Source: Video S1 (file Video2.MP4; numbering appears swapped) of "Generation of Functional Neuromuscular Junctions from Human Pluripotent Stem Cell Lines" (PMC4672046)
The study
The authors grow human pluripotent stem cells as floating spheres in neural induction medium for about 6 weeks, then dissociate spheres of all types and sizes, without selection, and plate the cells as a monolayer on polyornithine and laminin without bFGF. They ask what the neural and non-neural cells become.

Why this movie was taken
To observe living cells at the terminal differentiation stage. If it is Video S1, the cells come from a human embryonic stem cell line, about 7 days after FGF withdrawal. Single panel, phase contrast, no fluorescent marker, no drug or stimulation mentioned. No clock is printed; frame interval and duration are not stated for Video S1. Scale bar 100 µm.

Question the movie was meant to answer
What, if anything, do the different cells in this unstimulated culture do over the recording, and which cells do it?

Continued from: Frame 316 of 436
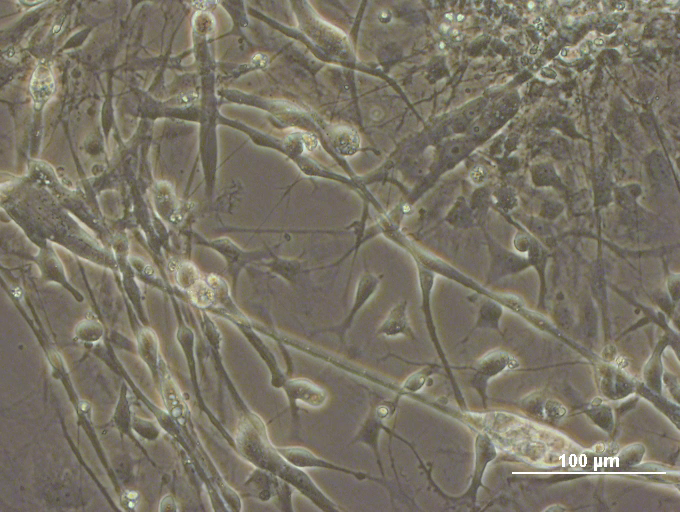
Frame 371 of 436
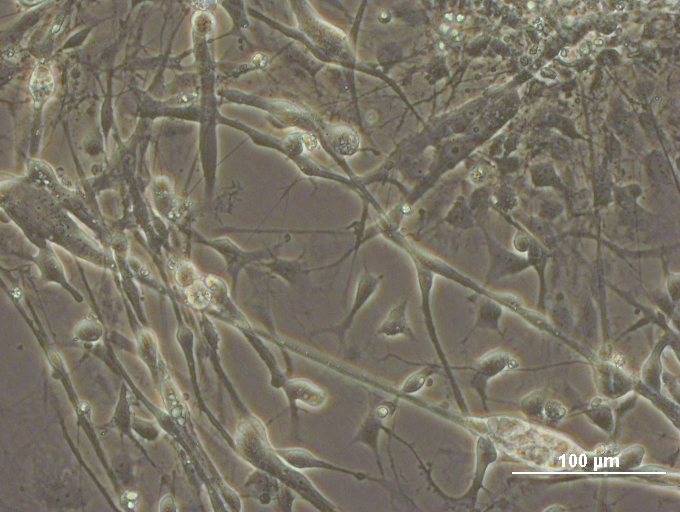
The contractile cells finish relaxing from the fourth contraction and then stay at rest. Most of the remaining recovery is done within about four frames: the rounded cells at the first cable's far end move outward by about another micrometre, the bundle beyond them by about 2 µm, and the swelling settles back into its long, slim shape. Four contractions have left no visible slack or torn attachment.

The second cable's junction slides back by about 1.5 µm, again alongside the swelling, and both then creep through the last fraction of a micrometre. A slow tail after each contraction, shared by all the moving parts, looks like a property of the tissue, probably viscous attachments, rather than of one cable.

No fifth twitch occurs in the 62 frames since the fourth began. That silence is within the range of earlier gaps, so it does not imply fatigue. Neuron-like cells in the gap stay put.

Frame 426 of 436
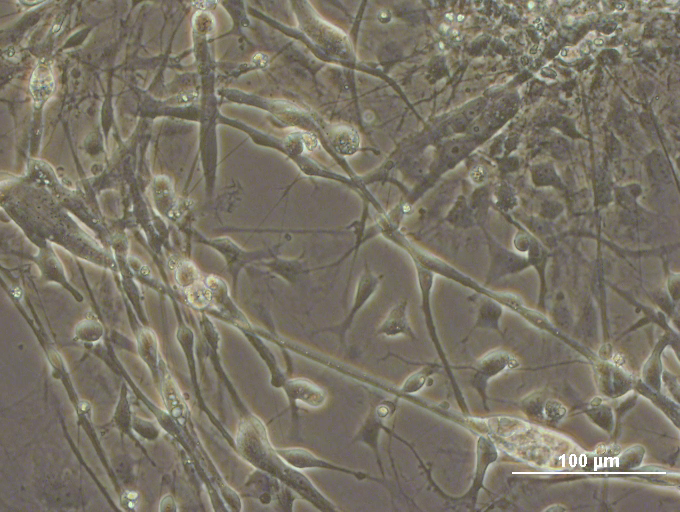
The contractile cells stay at rest throughout, and no other cell begins to move. The rounded cells at the first cable's far end keep their outward position, the swelling stays long and slim, and the second cable's junction bodies do not slide. The slow recoil after the fourth contraction has therefore ended, leaving no lasting creep.

About 117 frames have passed since that contraction began, which is still shorter than the longest earlier gap of 133. The silence thus fits sparse, irregular firing and gives no reason to infer fatigue. The muscle-like cells are presumably below threshold, with calcium back in stores and passive tension holding the cables straight.

Neuron-like cells, including those in the gap beside the first cable, keep their shapes and fine processes. Any firing by them would not show here, so sparse neuronal input and intrinsic excitability both remain possible triggers.

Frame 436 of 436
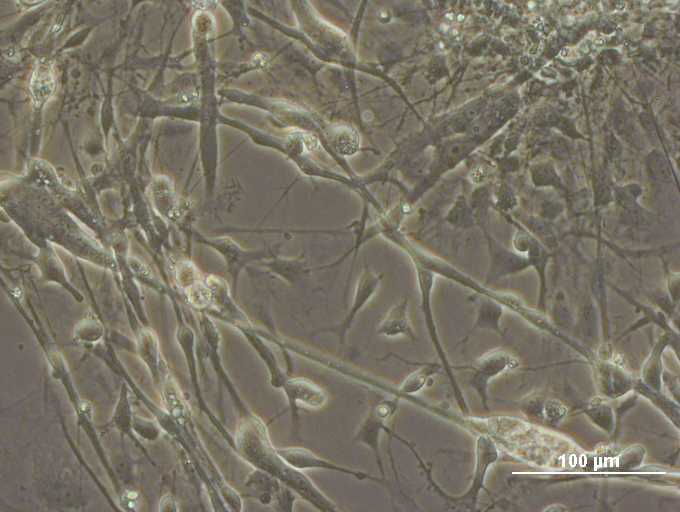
The contractile cells are still at rest when the recording ends, about 127 frames after the fourth contraction began. The rounded cells at the first cable's far end stay outward, the swelling remains long and slim, and the second cable's granules and junction bodies do not slide. The muscle-like cells are presumably still below threshold, held straight by passive tension.

Over the whole movie, four irregular, reversible contractions left their length and attachments essentially unchanged. Fast pull and slower release favour myotube-like cells, probably skeletal given the sparse rhythm, though striations or muscle markers would be needed to prove it. The second cable and the bundle beyond the first cable's far end joined all four, and the second cable's junction also made one small movement alone. A link is therefore very likely, but whether it is electrical, neuronal or mechanical is unresolved.

The neuron-like cells did not visibly move, but they could have fired unseen. Calcium imaging, or blocking acetylcholine receptors, would help separate intrinsic excitability from neuronal drive.

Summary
This mixed culture from unsorted spheres contains neuron-like cells, flatter cells and a connected set of contractile, muscle-like cells. Its main parts are a long cable joined to a refractile swelling, a second thick cable with a junction beside the swelling, and a bundle of cells beyond the first cable's far end. They rest at constant length, presumably held straight by passive tension, then shorten abruptly and re-extend more slowly. Such kinetics fit calcium-triggered actomyosin contraction followed by calcium reuptake and elastic recoil, though calcium was not imaged.

Joint contractions began at frames 66, 86, 219 and 309, so the intervals were 20, 133 and 90 frames. Each peaked within two to five frames, when the swelling and bundle had moved about 8 µm, the second cable's junction 4–5 µm and the first cable's far end 3–4 µm. Half of the pull was released about six or seven frames after it began, followed by a slow tail of about a micrometre. Around frames 94–96 the second cable's junction made one small extra movement alone. No other contraction occurs in any frame. Resting length returned each time, without visible detachment. Frame interval is unknown, so no rates in seconds can be given.

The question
Largely answered. Without any reported stimulus, elongated muscle-like cells contract together, irregularly and reversibly, while neuron-like cells in the gap neither move nor change shape. Frames 66–71, 86–89, 219–223 and 309–314 show the pulls, and the frames after each show release. Frames 1–65, 173–218 and 371–436 show rest.

The movie clearly shows that contraction occurs and where. It does not by itself prove cell identity: shape and sparse timing favour skeletal-type myotubes over cardiomyocytes. The study's other evidence agrees, since its six-day recording, labelled as myotube formation, shows similar long cells appearing, and the remaining live-recording caption, which then belongs here, describes spontaneous myotube contractions. What triggers the contractions, and whether the neurons fire, is not shown.

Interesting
1. Both cables and the bundle join all four contractions, the bundle starting a fraction of a frame later. Shared neuronal input, electrical coupling or a mechanical link could each explain this. Myotubes from human pluripotent cells can contract without added neurons (PMC5760720), while in other human nerve-muscle cultures blocking acetylcholine receptors abolished contractions evoked by stimulating the neurons (PMC6516829). Fast calcium imaging of all three parts, with receptor block, gap-junction block or cutting of a connection, would separate these.

2. The second cable's junction moves alone once, by about half a micrometre, while everything else relaxes. Within each contraction its movement is largest at the junction and smaller on both sides, so a contractile segment probably lies just beyond it. Moderate confidence, because the solitary movement is small and single. Calcium imaging of that segment would test it.

3. The vesicle-filled swelling deforms and swings sideways with every pull, then recovers. It could be a vacuolated part of a myotube or a separate cell cluster squeezed at its attachment. The deformation is clear, the identity uncertain. Membrane and nuclear dyes, then myosin and α-actinin staining of this same cell, would decide.

